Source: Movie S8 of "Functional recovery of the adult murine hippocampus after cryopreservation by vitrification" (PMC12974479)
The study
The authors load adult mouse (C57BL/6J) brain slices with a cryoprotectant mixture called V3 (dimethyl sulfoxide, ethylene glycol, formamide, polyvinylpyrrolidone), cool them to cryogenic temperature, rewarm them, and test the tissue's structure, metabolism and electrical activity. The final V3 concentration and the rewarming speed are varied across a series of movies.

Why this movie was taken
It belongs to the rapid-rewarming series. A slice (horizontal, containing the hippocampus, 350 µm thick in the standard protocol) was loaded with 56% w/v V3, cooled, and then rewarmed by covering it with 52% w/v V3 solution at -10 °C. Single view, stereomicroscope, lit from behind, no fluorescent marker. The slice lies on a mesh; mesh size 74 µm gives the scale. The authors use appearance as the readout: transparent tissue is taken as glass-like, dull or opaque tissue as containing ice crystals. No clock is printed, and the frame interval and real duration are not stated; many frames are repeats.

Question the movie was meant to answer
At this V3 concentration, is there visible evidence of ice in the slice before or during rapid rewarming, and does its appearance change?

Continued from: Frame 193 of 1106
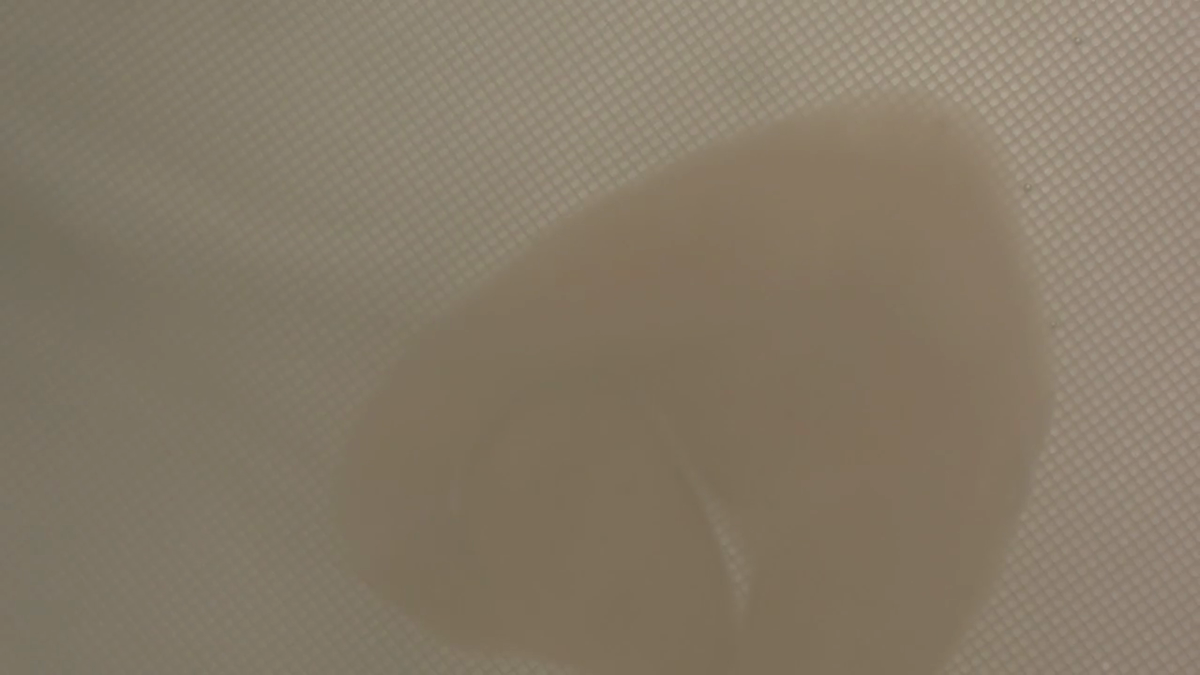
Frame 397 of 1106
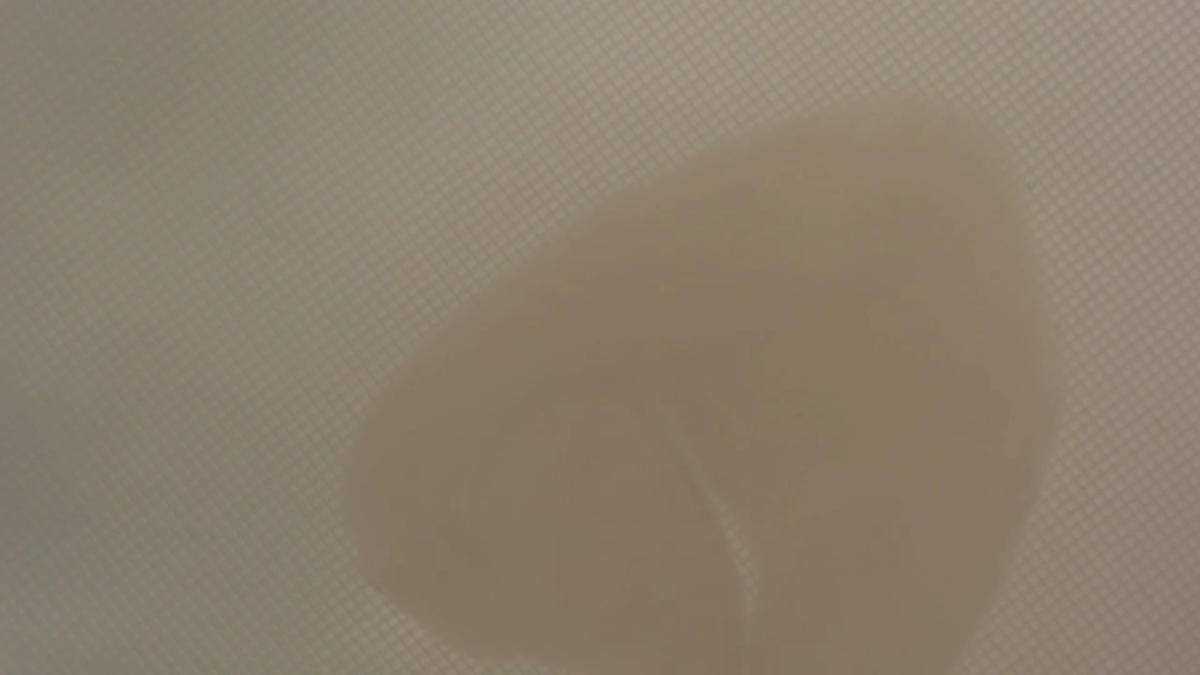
The slice has come through a much longer stretch of rewarming without visible ice growth, clearing or loss of structure. If the interval was long enough for tissue this thin to reach bath temperature, any remaining ice in a fully loaded slice should have melted. Yet the cortex and presumed hippocampal region still hide the mesh, so their muted transmission probably comes mainly from ordinary scattering by membranes, myelin and protein rather than ice. Neither temperature nor elapsed time is shown, so this remains an inference.

The tissue looks slightly brighter, but so does much of the bare mesh beside it, which points to changed light or liquid rather than melting crystals. Both side margins and the cleft have shifted slightly the same way, so the slice moved without clear swelling, although slow water entry too small to see is possible. Shadows still drift over the mesh, so the surrounding solution is probably still mixing.

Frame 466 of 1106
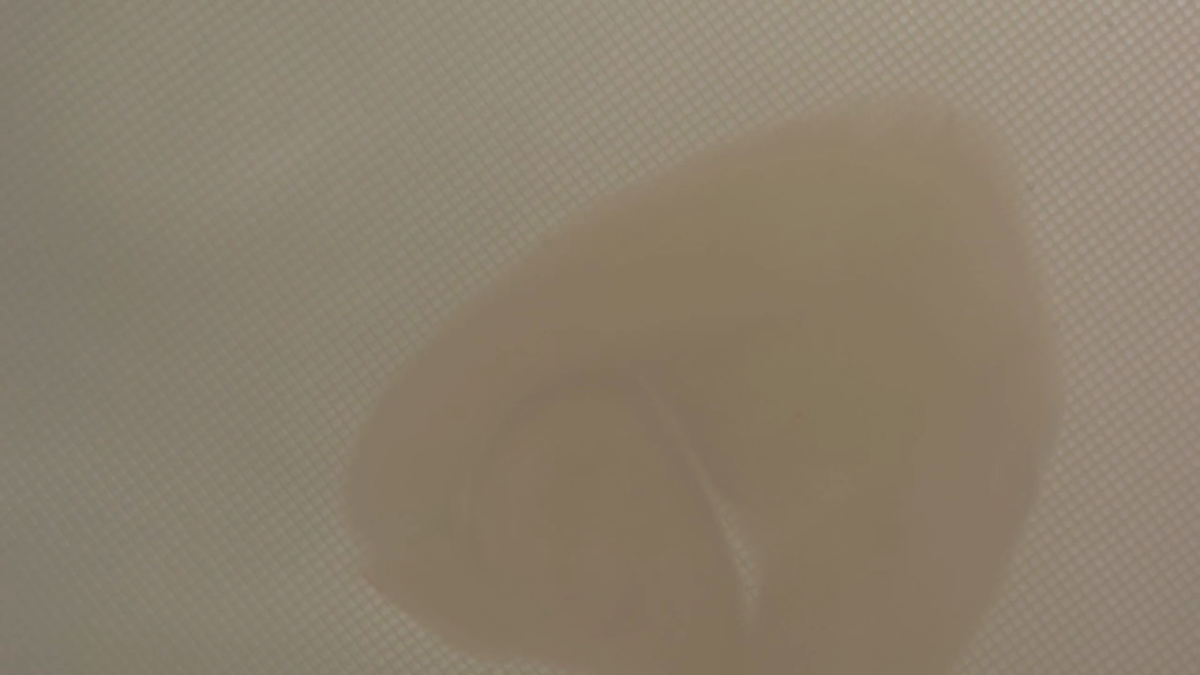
The slice stays free of visible ice growth or melting, and its internal anatomy is easier to read. The tract band arching over the presumed hippocampal region is darker, faint curved layers appear within that region, and the cleft can be followed further toward its upper end. Those layers probably reflect alternating cell-body and fiber-rich zones, and their regular, anatomical pattern does not look like crystals. They persist over the later frames, but nearby mesh is also slightly crisper, so a clearer view through the liquid is the simplest cause.

A tissue contribution is possible: if the 52% bath has begun to dilute V3 in the slice, the fluid's refractive index would fall and myelin would scatter more light. The outline and cleft show no clear swelling, so any water entry is small. Beside the slice, a bright streak over the mesh drifts and fades, suggesting that bath mixing continues, now probably with weaker gradients.

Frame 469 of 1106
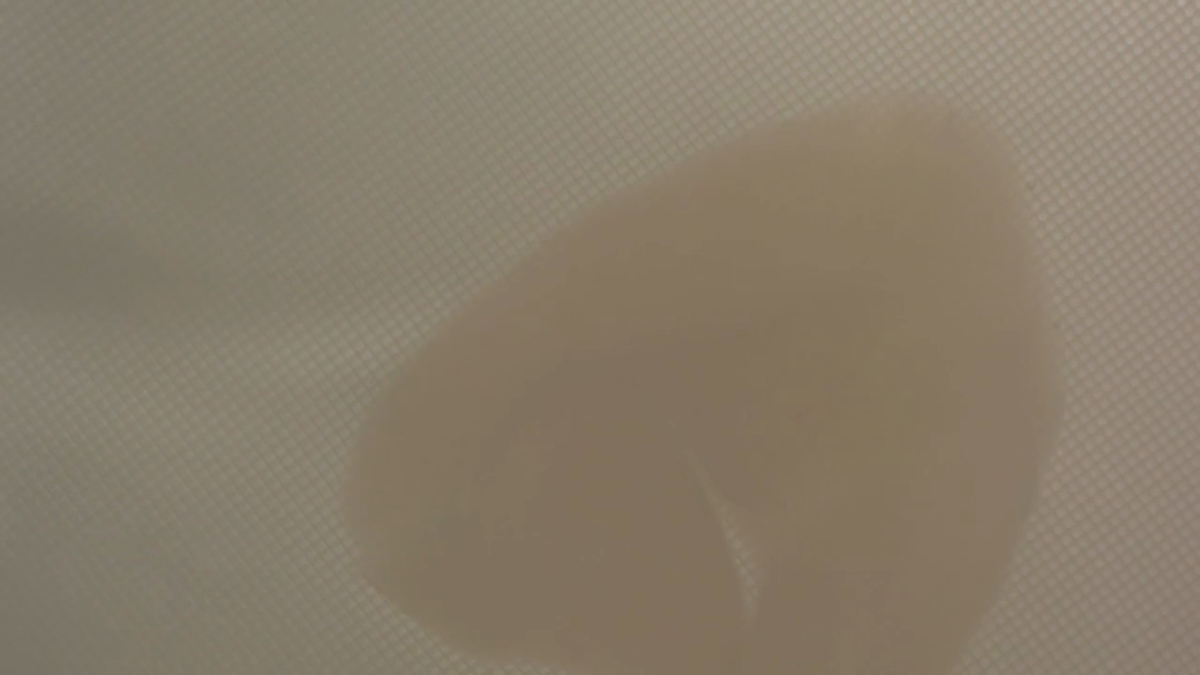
The slice keeps its form, but its internal anatomy abruptly becomes harder to read. The tract band over the presumed hippocampal region, the layers within it and the upper cleft all fade in a single frame step. In the same step, slice and bare mesh dim together by about 2%, and the shadows over the mesh are replaced by a different pattern, whereas before this they drifted smoothly. A cut or skip in the recording is the most likely cause, so an unknown time may have passed; sudden disturbance of the bath liquid is less likely. The neuropil itself probably did not change.

Ice clouding could also hide these layers. However, no front spreads through the tissue, and new ice is unlikely in tissue near a 52% bath that is itself liquid at -10 °C. Mesh still shows through the lower cleft and the outline holds, so there is no clear swelling.

This weakens my suggestion that V3 dilution had increased myelin scattering, since contrast fell instead of continuing to rise; my inference that the bath gradients were fading was also premature.

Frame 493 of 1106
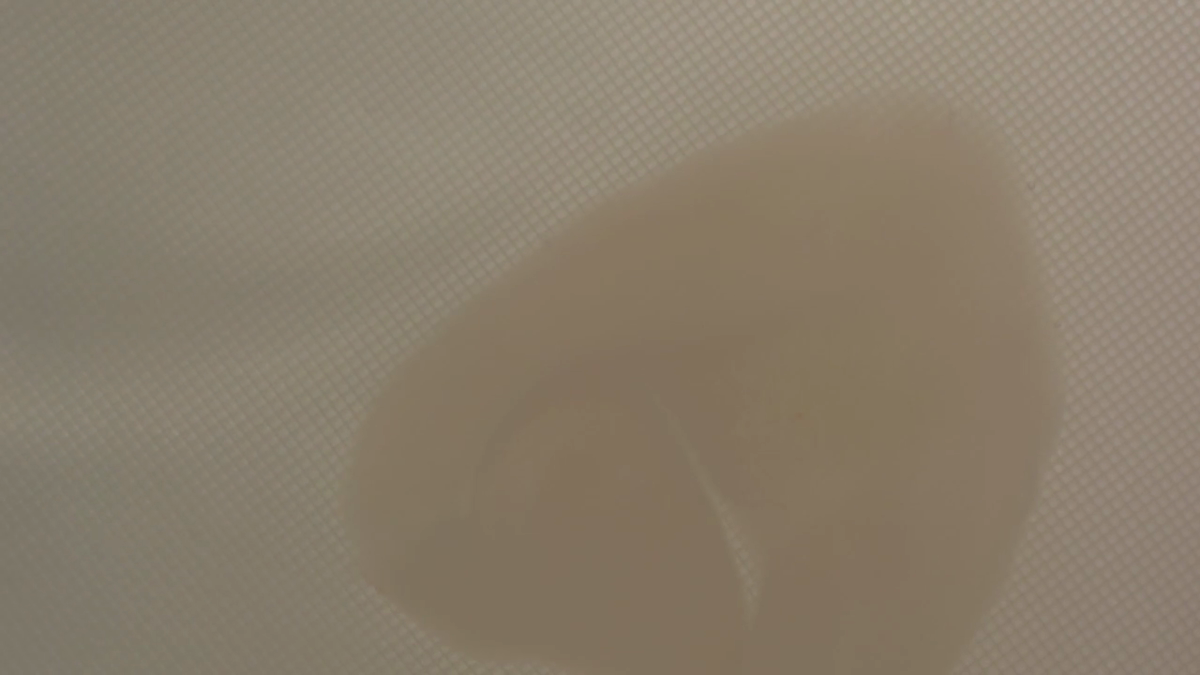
The slice shows no lasting clouding: the tract band arching over the presumed hippocampal region and the upper cleft return over a few frames, in the same places as before. If ice had hidden them, it would have had to form and melt almost at once across separate regions, with no front and no disturbance of the layers. The fade therefore lay in the view, not in the neuropil. Abrupt loss followed by gradual return also fits video compression, a cause I should have listed alongside disturbed liquid.

Shadows still shift and re-form over the bare mesh, so solution of uneven concentration or temperature is probably still moving past the tissue. The outer margin and lower cleft keep their shape, giving no sign of clear in-plane swelling despite the more dilute bath. Slow exchange of water and V3 may be under way, but tract contrast is too unreliable to track it. Structural continuity also says nothing yet about whether the membranes or synapses still function.

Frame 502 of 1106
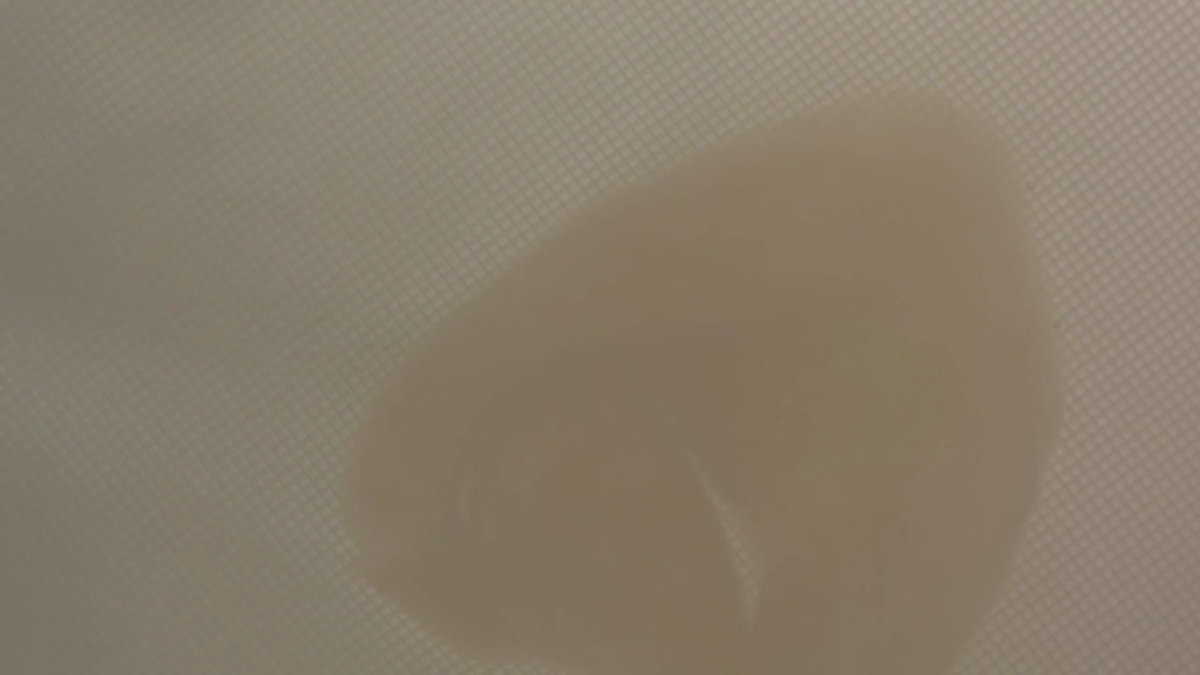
The slice gives no sign of freezing, melting or changing volume. The tract band over the presumed hippocampal region, the layers within it and the upper cleft fade gradually, then drop sharply near the end of the interval. Meanwhile the lower cleft still shows mesh, and the outer margin keeps its position. Growing ice should add new scattering and darken or cloud the neuropil; here only fine contrast is lost, over an almost unchanged level of transmission.

This is the second such abrupt loss, which strengthens video compression as the likely cause. The shadow over the bare mesh is strong while the tract is still clear, then softens as the tract fades, so I was too quick at the first loss to tie the tissue's fading to the passing shadow.

The shifting shadow suggests that the bath is still mixing. V3 may be slowly leaving the cells as water enters, but the steady outline shows no net swelling.

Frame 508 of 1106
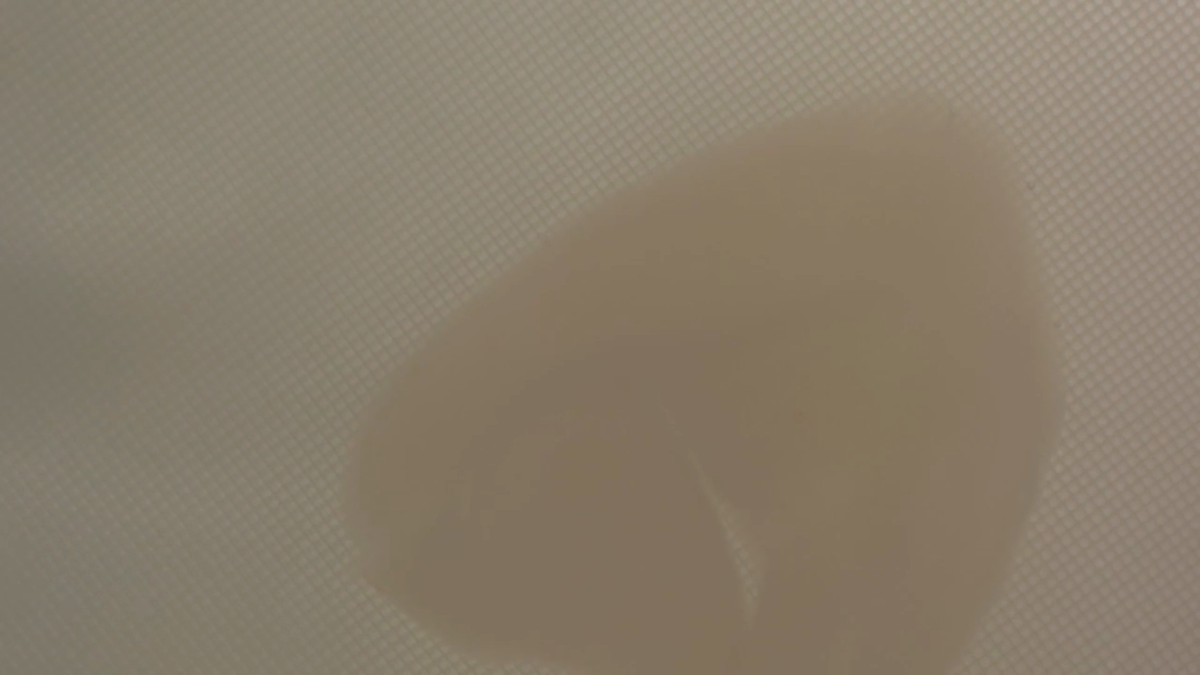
The slice stays free of visible freezing, melting or volume change. Its upper cleft becomes traceable further, and the curved layers in the presumed hippocampal region partly return in their former places, while the cortex keeps its even translucency. This second recovery supports a loss of image detail rather than ice forming and melting within the neuropil. The outer margin and cleft width hold, so any exchange of V3 for water is still too small or too balanced to alter the tissue's outline.

The only clear change lies over bare mesh, where a broad, soft shadow deepens and shifts from frame to frame without spreading into the slice. I treated such shadows too readily as evidence of bath mixing: cold vapour drifting through the light path or ripples on the liquid surface could also produce them. They therefore cannot show how quickly solution is renewed at the tissue surface, or how far V3 dilution has progressed.

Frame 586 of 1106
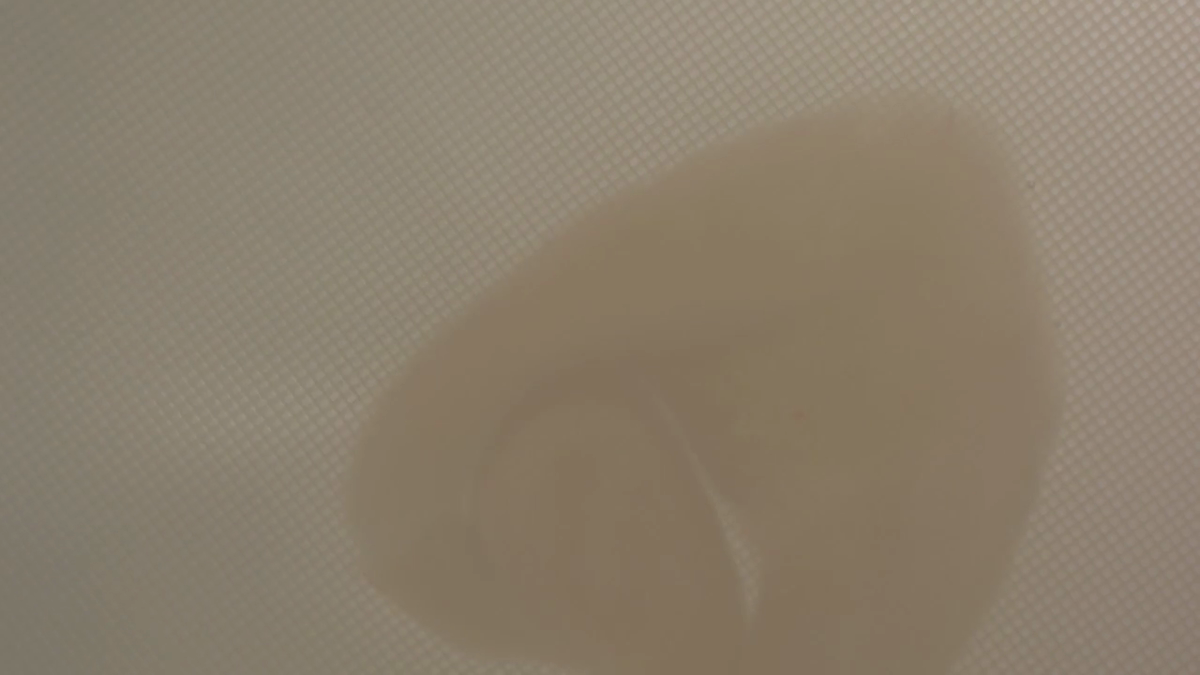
The slice remains free of visible freezing or melting, and its regions keep their positions relative to one another. The arching tract, the rim of the presumed hippocampal region and the cleft's narrow upper end are now easier to trace, in their former places. If water were entering grey matter and myelinated tract at very different rates, uneven swelling would probably bend the arch or squeeze the cleft. Neither happens and the outer margin holds, so any V3-for-water exchange is still slow or balanced.

The clearer anatomy is not good evidence of ice melting or of a change in myelin. Shortly before, the same features fade abruptly and then return over several frames. The slice and bare mesh dim together during that lapse and brighten together as it ends, so I leaned too heavily on compression: drifting vapour or disturbed liquid probably contributes too. Weaker shadows over the mesh at the end may simply mean a clearer light path.

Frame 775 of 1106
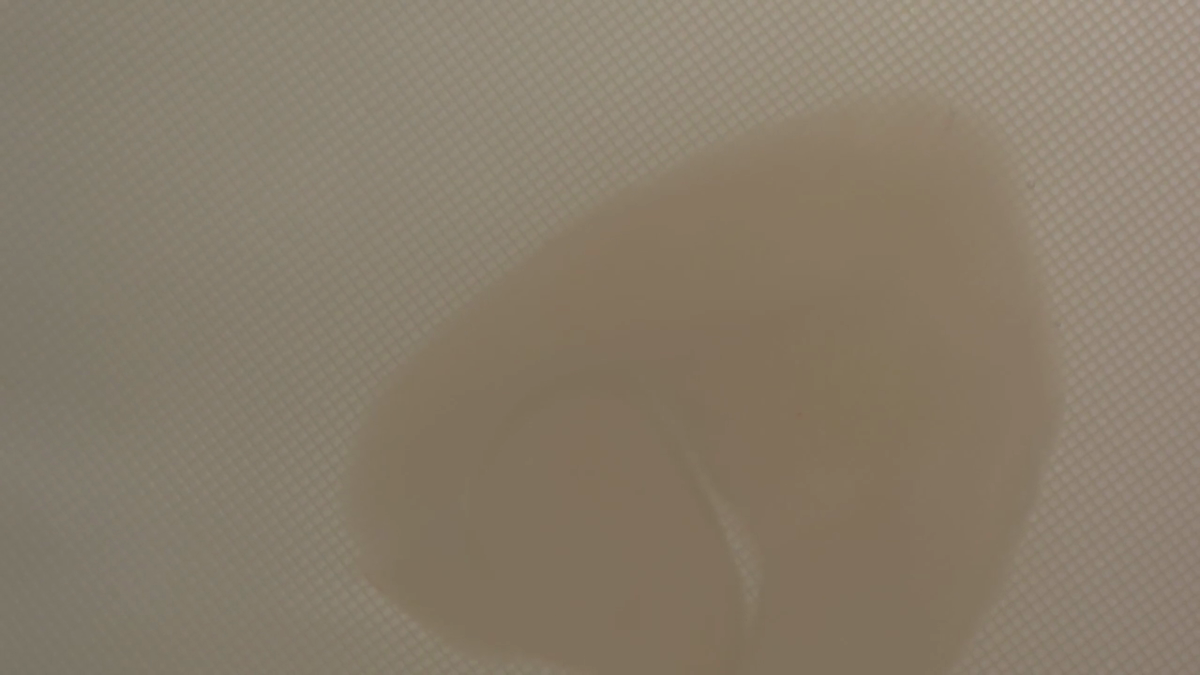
The slice shows no lasting clouding, clearing or deformation over this longer stretch. Any ice still growing would by now probably have added scattering that accumulates. Instead, the arching tract and upper cleft fade and partly return within a few frames, in their former places. The slightly dimmer tissue is matched by dimmer mesh beside it, so the light path, not the neuropil, probably changed.

Steady size now says a little more about exchange. If 56% V3 in the tissue were diluted to 52% by water entry alone, volume would rise by up to about 8%, or 2–3% in width if swelling were even in all directions. The side margins and cleft hold to about that limit or better, so full swelling of this kind is not apparent. V3 leaving as water enters, slow exchange, or swelling mainly in the unseen thickness could each explain this. The clearer light path I suggested at the last note did not last.

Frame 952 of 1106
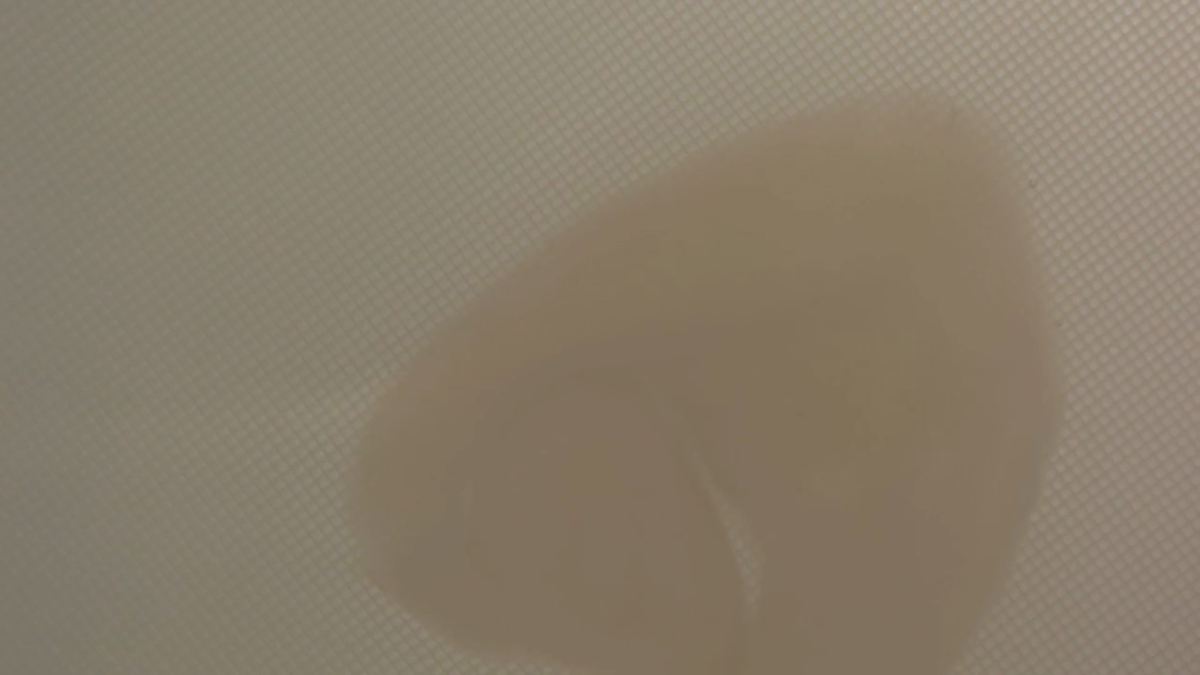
The slice has kept the same state over this long stretch: the cortex and presumed hippocampal region stay evenly translucent, with no lasting cloud, clearing or crack. The side margins and cleft again hold their positions, so there is no visible in-plane swelling. If the tissue has reached bath temperature, as is likely by now, ice is no longer the main threat. In other tissues, the hazards after rewarming are the chemical toxicity of concentrated permeating solutes, which cold slows, and osmotic swelling if they are removed too fast. A bath only slightly weaker than the load probably limits that second stress.

Fine mottling in the cortex and the sharpness of the tract and upper cleft come and go within a few frames, while a brighter patch drifts over bare mesh away from the slice. None of this leaves a mark on the tissue. Membrane or synaptic injury would be far too small to see here, so the steady appearance supports absence of coarse ice, not survival.

